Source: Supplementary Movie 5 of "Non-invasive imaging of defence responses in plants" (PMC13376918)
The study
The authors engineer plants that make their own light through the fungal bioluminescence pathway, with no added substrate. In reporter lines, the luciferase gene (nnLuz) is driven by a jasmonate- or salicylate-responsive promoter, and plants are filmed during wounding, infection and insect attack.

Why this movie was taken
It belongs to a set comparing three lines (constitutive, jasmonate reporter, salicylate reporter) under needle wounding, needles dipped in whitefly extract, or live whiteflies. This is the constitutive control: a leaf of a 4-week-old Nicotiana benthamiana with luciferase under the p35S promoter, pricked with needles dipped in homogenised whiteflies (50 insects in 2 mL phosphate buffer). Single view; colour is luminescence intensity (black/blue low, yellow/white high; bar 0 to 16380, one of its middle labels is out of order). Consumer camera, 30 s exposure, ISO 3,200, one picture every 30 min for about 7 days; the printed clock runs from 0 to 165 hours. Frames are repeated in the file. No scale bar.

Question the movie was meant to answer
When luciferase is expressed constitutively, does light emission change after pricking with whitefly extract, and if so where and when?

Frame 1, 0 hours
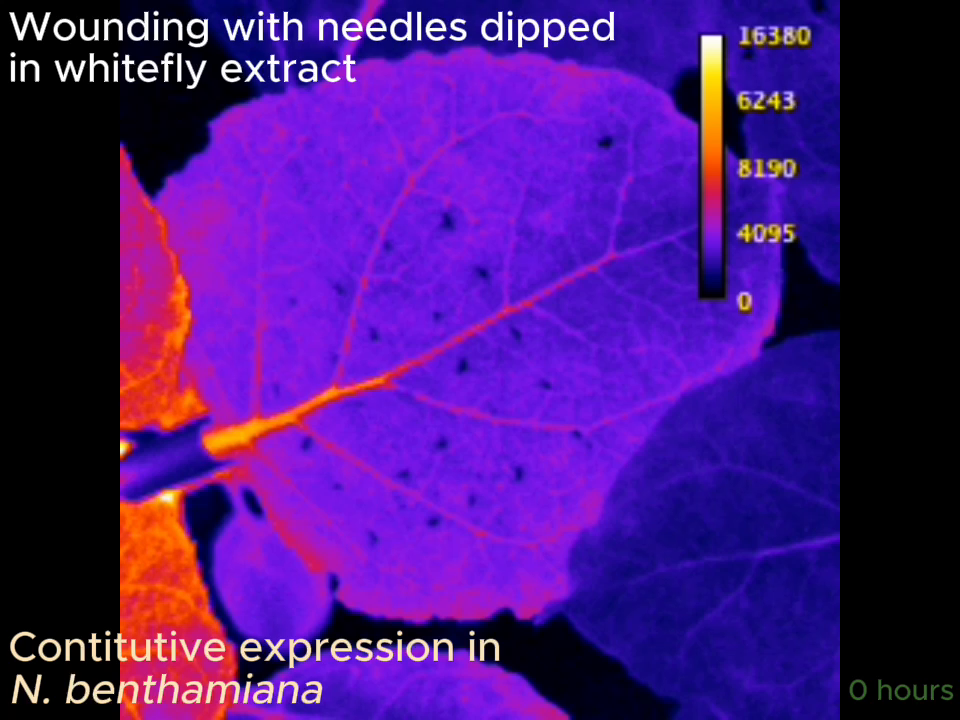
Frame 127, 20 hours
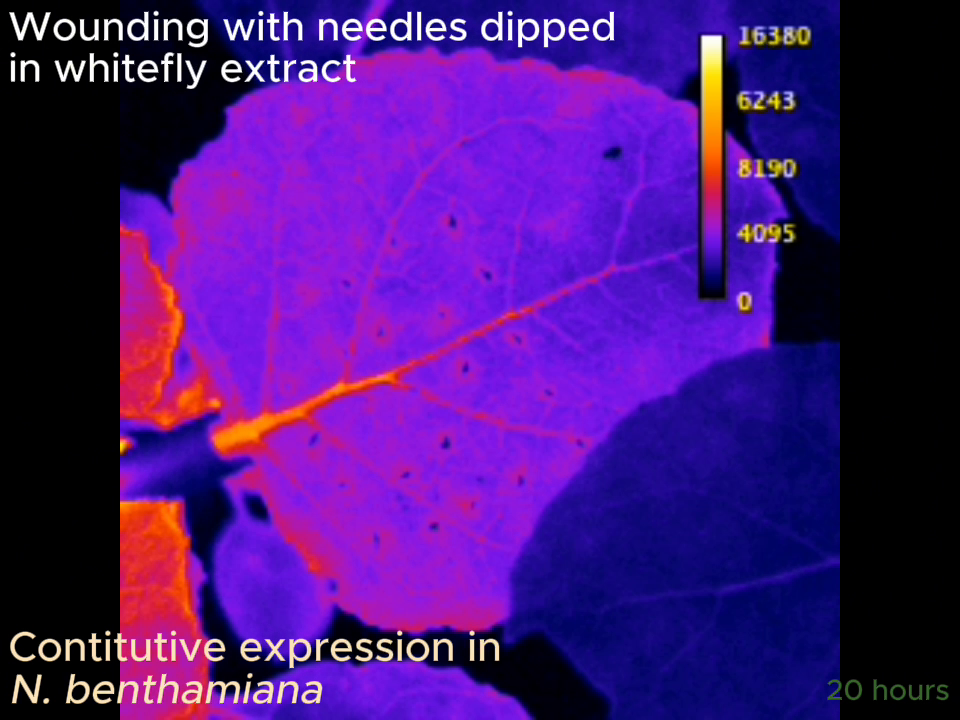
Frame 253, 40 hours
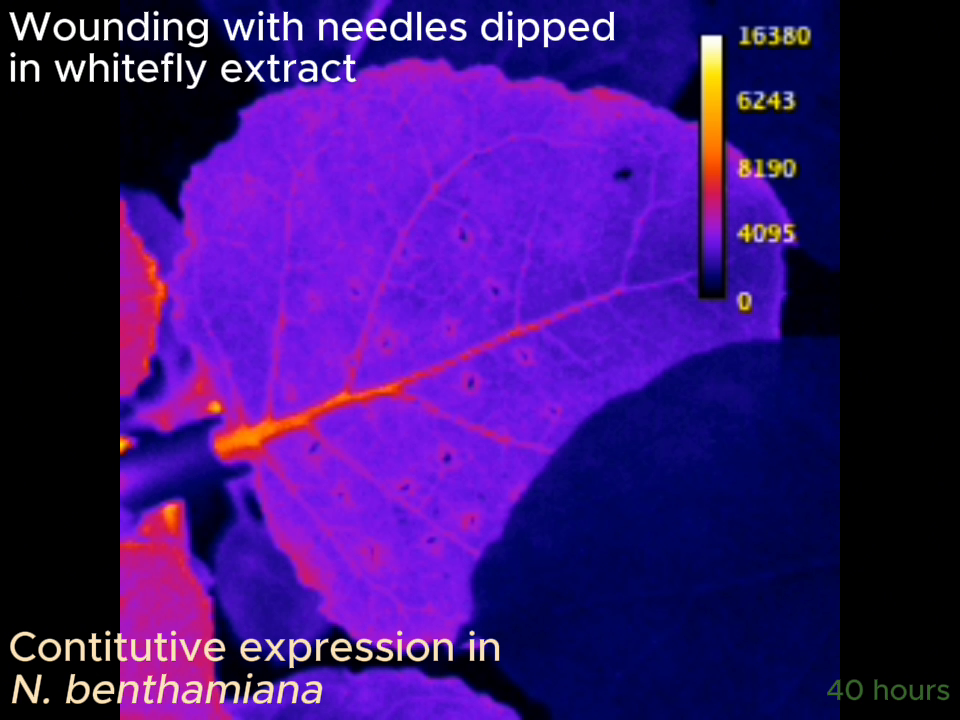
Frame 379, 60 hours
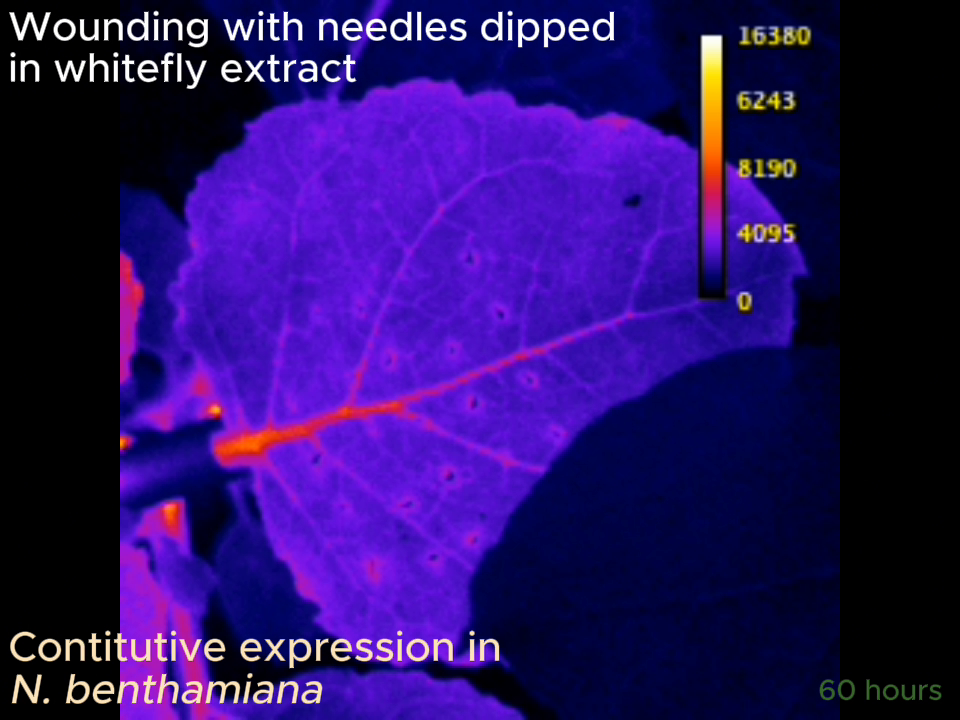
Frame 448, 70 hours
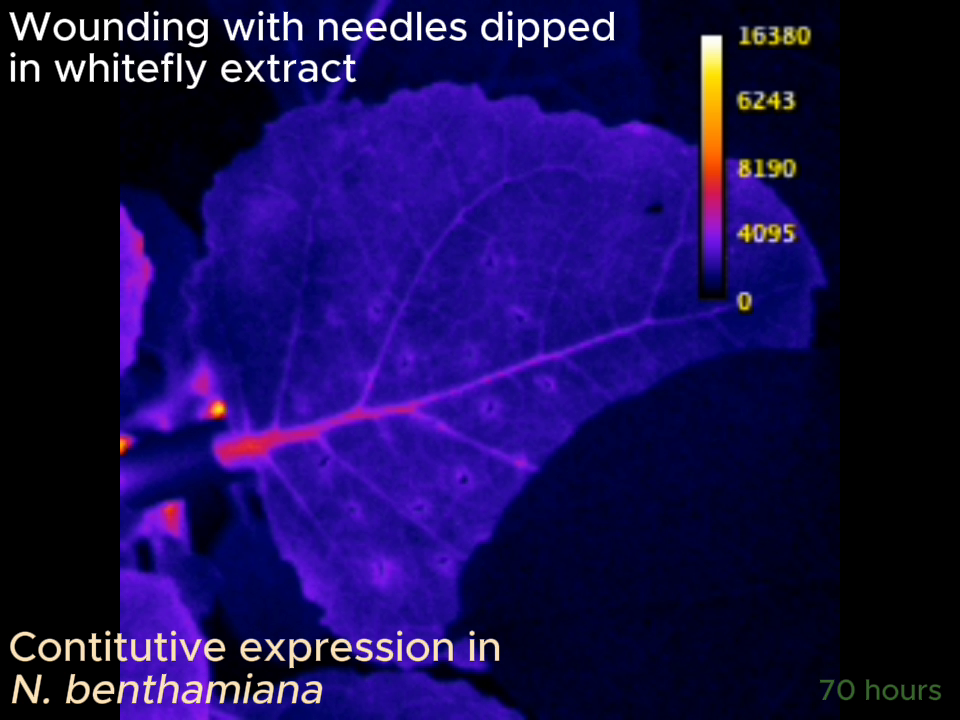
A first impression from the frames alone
Angular patches of tissue fall silent beside some wounds hours after pricking and then recover. Seen: around frames 58-87 some wounds carry a star-like or angular dark area larger than the original hole, and this is gone by about frame 115. The delay argues against immediate crushing and the recovery against cell death. Inference: angular outlines suggest compartments bounded by minor veins, such as areoles flooded by leaking sap or extract, starved of oxygen, or transiently short of precursor. Clean-needle wounds reportedly do the same, so insect molecules are not required. A delayed, reversible shutdown of light beside a wound is not explained by the background.

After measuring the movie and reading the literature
Leaf tissue beside some wounds temporarily goes dark
In two glowing Nicotiana leaves, 6 of 28 sampled needle-prick sites were surrounded, starting 5 to 8 hours after pricking, by a patch of tissue that dimmed by roughly a quarter to a half and recovered by about hour 17; it happened with and without whitefly extract, and the cause is untested.

No mechanism was tested: there are no oxygen, precursor or time-lapse bright-field data, and minor veins are not resolved, so the reader's idea of vein-bounded compartments cannot be checked. What can be checked is whether the patches exist, and they do.

Most pricks in these constitutively glowing leaves leave a small, steady dark hole. At 6 of 28 sampled sites, in two of two pricked leaves, a larger area dims hours later and then recovers. The wound near the lower margin is brighter than its surroundings at 4-6 h (1.15-1.19), falls to 0.80 at 8 h and 0.62 at 13 h, and returns to 1.04 at 17 h. Area darker than both the earlier and later state is 212-832 px at the six wounds, 0-25 px at the other 22 sites and at most 87 px at 120 random places. Depth alone does not separate them, since a few random places are as deep. The wounds were picked by eye and unblinded.

The needle-only leaf shows it at 3 of 14, so whitefly extract is not required. The unpricked leaf shows none by eye; the reporter movies are too dim.

In the needle leaf the dim zone shifts outward at three wounds, one partly hidden by a young leaf; in the extract leaf two of two measured stay at the wound. Recovery starting from the wound side is clear at one of five. Travelling rings are therefore a lead from one leaf, not an established result.

Flooded areoles fit imperfectly: onset is late, a ring and a crescent form, and buffer-infiltrated tissue is bright at 0 h without a dark zone at 10 h. I favour, at about 50%, a temporary shortage of substrate or oxygen for the light reaction in living tissue. Against it, 22 of 28 sampled sites do nothing, and the bright phase that might signal precursor activation precedes dimming clearly at only two of six and also occurs at wounds that never dim. A drying droplet is not excluded. Half-recovery at about 12-15 h in all six, near the whole-leaf peak, only hints at a common timing cue.

The paper does not report it in the passages read. Supp. Fig. 12 shows these leaves at 0, 20 and 80 h, missing the event, and the authors told reviewers there was no notable response. The nearest opened paper reports stress-altered light through caffeic acid supply. What remains new is a delayed, local, reversible dim patch at individual pricks. The original glowing-tobacco paper could not be opened, so earlier description is possible.

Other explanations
Liquid flooding or water-soaking of areoles (about 25%, reader's first option). For: patchy, reversible, A abuts large veins. Against: onset hours late; ring shape in B and crescent in C; buffer-infiltrated zones in p35S leaves are bright at 0 h with no visible dark zone at 10 h (Supp. Fig. 12A). Not excluded: pockets could fill late.
Change of optics, such as a surface droplet, exudate or tissue curl (about 15%). For: a drying droplet could make a ring. Against: slow growth over hours in two plants. Not excluded without bright-field.
Microbial growth or cell death (about 5%). For: dark rings with a lit centre 10 h after Pseudomonas infiltration. Against: recovery.
Overlying leaf or tracking error (about 5%). Seen separately; affects A at 9-10 and 13-14 h and E after 14 h only.
Daily timing as a modifier (undecided): half-recovery falls at about 12-15 h in all six while onset is about 5-8 h, and both leaf medians peak near 16 h. The spread is similar for onset and recovery, so synchrony is only a hint.
Oxygen versus precursor shortage are sub-options of the best explanation and are not separated.

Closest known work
Nearest opened: PMC10363767 (key-word passages). Autoluminescent plants; light changes with stress through caffeic acid supply, and it cites earlier data that injury raised light. Same: stress alters light through precursor supply. Left as new: a delayed, local, reversible dim patch around individual pricks in a constitutive line.
PMC13376918 (source, opened): same movies, reports wound brightening, not dimming.
PMC10927554 (opened by key words): no passages on wounding, injury, damage or waves.
PMC7610436 (original glowing tobacco, id from memory): not openable, so earlier description there is not excluded.
PMC11707877 (abstract opening only): hypoxia at Botrytis infection sites in Arabidopsis; pathogen, no light loss shown.
PMC7164954, PMC10923510 (titles and openings only): pathway engineering.
Searches for rings or waves at leaf wounds and wound hypoxia gave nothing matching.

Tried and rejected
Exposure, fading, display scaling: rejected by local ratios and steady neighbouring wounds. Repeated frames: 3 per picture. Noise: random sites almost empty by area, though some are as deep as A, B and F. Overlying leaf: explains parts of A and E only. First tracking of A and F drifted; redone with affine registration. Insect extract as requirement: rejected, needle-only leaf shows it. Outward movement in D and E: not found. General re-lighting from the wound side: dropped, clear only in C. Bright halo as a precursor of dimming: not consistent. Strict synchrony of recovery: weakened on re-reading. Reporter movies 8, 10, 11: too dim to show a dip.

